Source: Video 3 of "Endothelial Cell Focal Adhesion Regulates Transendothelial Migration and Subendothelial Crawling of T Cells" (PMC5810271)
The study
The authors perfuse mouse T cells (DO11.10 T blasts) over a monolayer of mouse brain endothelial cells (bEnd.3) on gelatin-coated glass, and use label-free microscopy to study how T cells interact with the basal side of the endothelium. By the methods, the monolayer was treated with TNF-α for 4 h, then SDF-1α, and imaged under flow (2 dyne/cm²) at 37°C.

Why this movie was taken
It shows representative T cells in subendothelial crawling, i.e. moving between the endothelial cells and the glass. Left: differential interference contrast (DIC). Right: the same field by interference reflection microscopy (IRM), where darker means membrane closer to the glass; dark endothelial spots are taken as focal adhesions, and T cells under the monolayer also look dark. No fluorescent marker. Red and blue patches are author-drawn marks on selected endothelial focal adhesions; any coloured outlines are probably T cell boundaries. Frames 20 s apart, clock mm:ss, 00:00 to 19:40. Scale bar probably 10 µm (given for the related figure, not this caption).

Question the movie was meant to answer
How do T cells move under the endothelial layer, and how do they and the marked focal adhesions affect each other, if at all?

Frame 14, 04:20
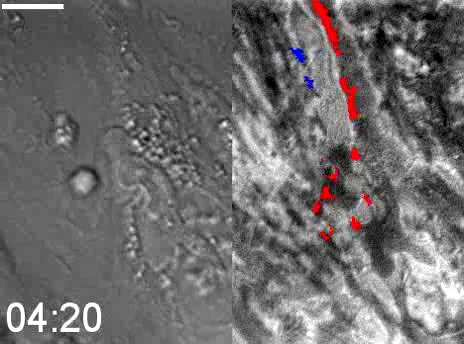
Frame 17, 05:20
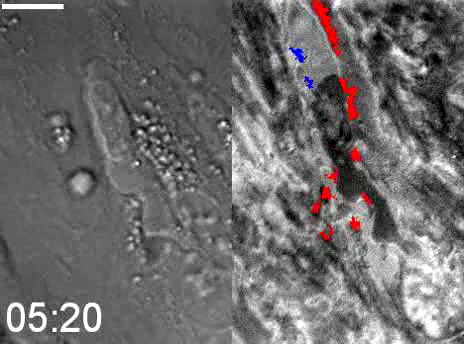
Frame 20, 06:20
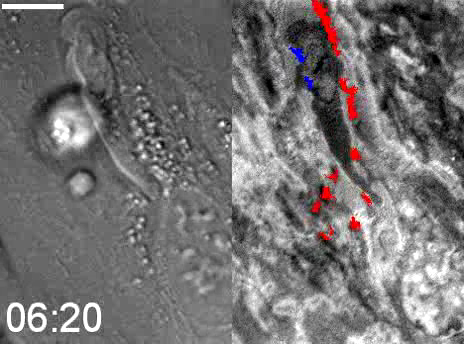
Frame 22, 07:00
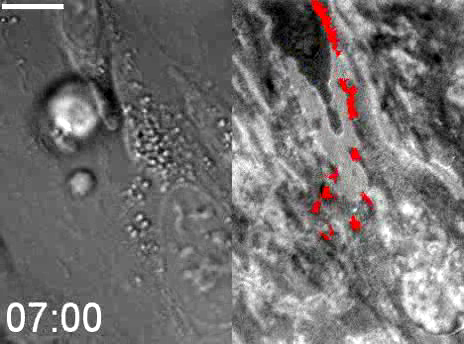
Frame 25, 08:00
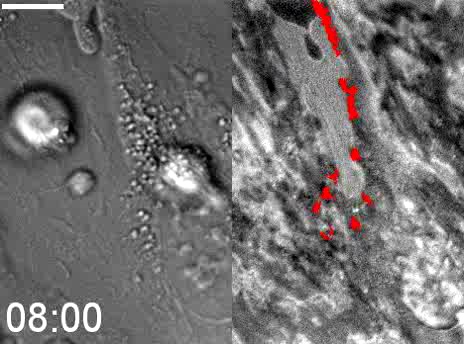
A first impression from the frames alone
The endothelial base comes off the glass around an adhesion pair before the T cell makes close contact there, and the loss is one-sided. Seen: between 04:20 and 05:00 mottled membrane around the small marked pair turns smooth and pale while the first T cell's dark contact is still several micrometres away. The strip widens toward this pair, not toward the long marked row opposite. The pair's marks are gone by 06:40. No obvious dark spots have returned at the site by 10:40, while the long row stays marked throughout. Inference: the moving cell may peel the base ahead of itself by tension or fluid pressure, so weak anchors fail remotely and a stronger row acts as a fixed wall. Caveat: the marks are author-drawn and hide the adhesions, so loss under the marks is inferred from the surrounding membrane.

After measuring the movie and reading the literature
Blood-vessel cell base lifts ahead of T cells
In two of three T cells followed clearly, and more weakly in the third, the base of the blood-vessel cell layer appears to rise off the glass micrometres ahead of the crawling T cell, but whether the marked anchors beside the path let go before the T cell reaches them cannot be seen.

When a T cell crawls between endothelium and glass it must lift the endothelial base. The question was whether that base lifts before close contact, and whether a small adhesion pair is lost remotely and on one side only.

What cannot be claimed comes first. The blue marks are opaque paint, fixed until frame 20 and removed at frame 21 when the T cell covers the site, so the order of adhesion loss and contact is hidden. One-sidedness is not supported: in three of three compared rows both channel edges have moved outward just before contact. And the membrane does not become brighter on average before contact.

What remains is loss of interference texture ahead of the cell. The strip starts as a pale, fringed, already raised channel. Its fringes fade to uniform grey while dark contact is still about 5-10 µm away. DIC puts the T cell body 1.7-2.8 µm ahead of dark contact, so I tested sites one frame before the cell came within about 4 µm. Texture had halved at 26/56 sites for the first T cell against 0/34 distant sites, and at 26/101 against 8/174 for the Video 1 cell. The second T cell was weak, 17/76 against 6/80, in a channel already smooth. Most contacted sites did not reach that threshold, the sites overlap, and the controls lie outside the channel. One of five fixed Video 1 sites showed nothing; Video 2 showed no clear leading zone. One control patch partly smoothed during the slow early phase. The effect is therefore clear in two of three measured cells, in two movies of one culture system.

The best explanation is that the T cell opens a water-filled gap ahead of itself, partly by inflating an existing channel. The gap, and pressure or tension as cause, are inferred; a thin T cell sheet invisible in DIC remains the main rival.

The source paper reports this pair as detached and the base as raised after passage, with minimal intensity fluctuation before. My grey values agree with that; mean intensity does not register a loss of texture. Fig 6A shows the smooth strip ahead without comment. Figs 1-2 contain no T cells. A later TIRF study found neutrophils leave adhesions intact and warned that T cell signal hides adhesions in interference images. Nine limited searches found no report of lifting ahead of a subendothelial leukocyte. Raw IRM with labelled endothelial adhesions and a T cell membrane dye would decide it.

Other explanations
1. Thin T cell sheet hovering above the glass. For: DIC front leads dark contact by 1.7-2.8 µm. Against: effect remains at the 24 px cut-off. A sheet invisible in DIC is not excluded; no membrane dye. About 0.25 for the full extent.
2. Pre-existing channel merely inflated. For: pale, fringed strip at frame 1, cell 2 weak in an already smooth channel. Against: Video 1 shows it in textured membrane. About 0.5 as a contributor in the main movie.
3. Focus, contrast or compression. For: grey drifts, block patches, right control partly smooths, control medians fall to 0.82 around cell 2. Against: 0/34 and 8/174 at distant sites. About 0.07.
4. Endothelial contraction or signalling; no marker, untested, about 0.15.
5. The pair itself lost only on contact; compatible with all pixels, about 0.6-0.7 for the adhesions.

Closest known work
PMC5810271 (source, opened): nearest. Same movie; reports pair detachment and widening AFTER passage. New here: texture loss BEFORE contact.
PMC8167051 (opened by passages): TIRF with paxillin-mNeonGreen, neutrophils leave endothelial adhesions intact and go round; warns that T cell signal hides adhesions in the source's IRM, which weakens the adhesion-failure claim. No base lifting ahead in passages read.
PMC4800500 (opened by passages): same group, DIC/IRM, T cells under endothelium; about nuclei.
PMC4266671 (opened by passages): melanoma cells migrate under endothelium; no gap measurement in passages read.
PMC10656516 (abstract only): hydraulic opening of adhered vesicles; analogous physics.
Left as new: loss of interference texture ahead of the T cell, in 2 clear and 1 weak of 3 cells.

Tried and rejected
Adhesion loss under marks: hidden, no raw frames; Fig 6A keeps the marks. One-sided widening: rejected as stated. Brightening before contact: not found, grey falls slightly. Cell 2 as a strong replicate: weak against controls, and its far smoothing at y=35 coincided with a general grey drop. Video 1 site B and Video 2: no leading effect. First Video 1 mask before frame 20 caught dark endothelium; replaced by a baseline-subtracted mask, still incomplete. Pressure v tension: not separable.

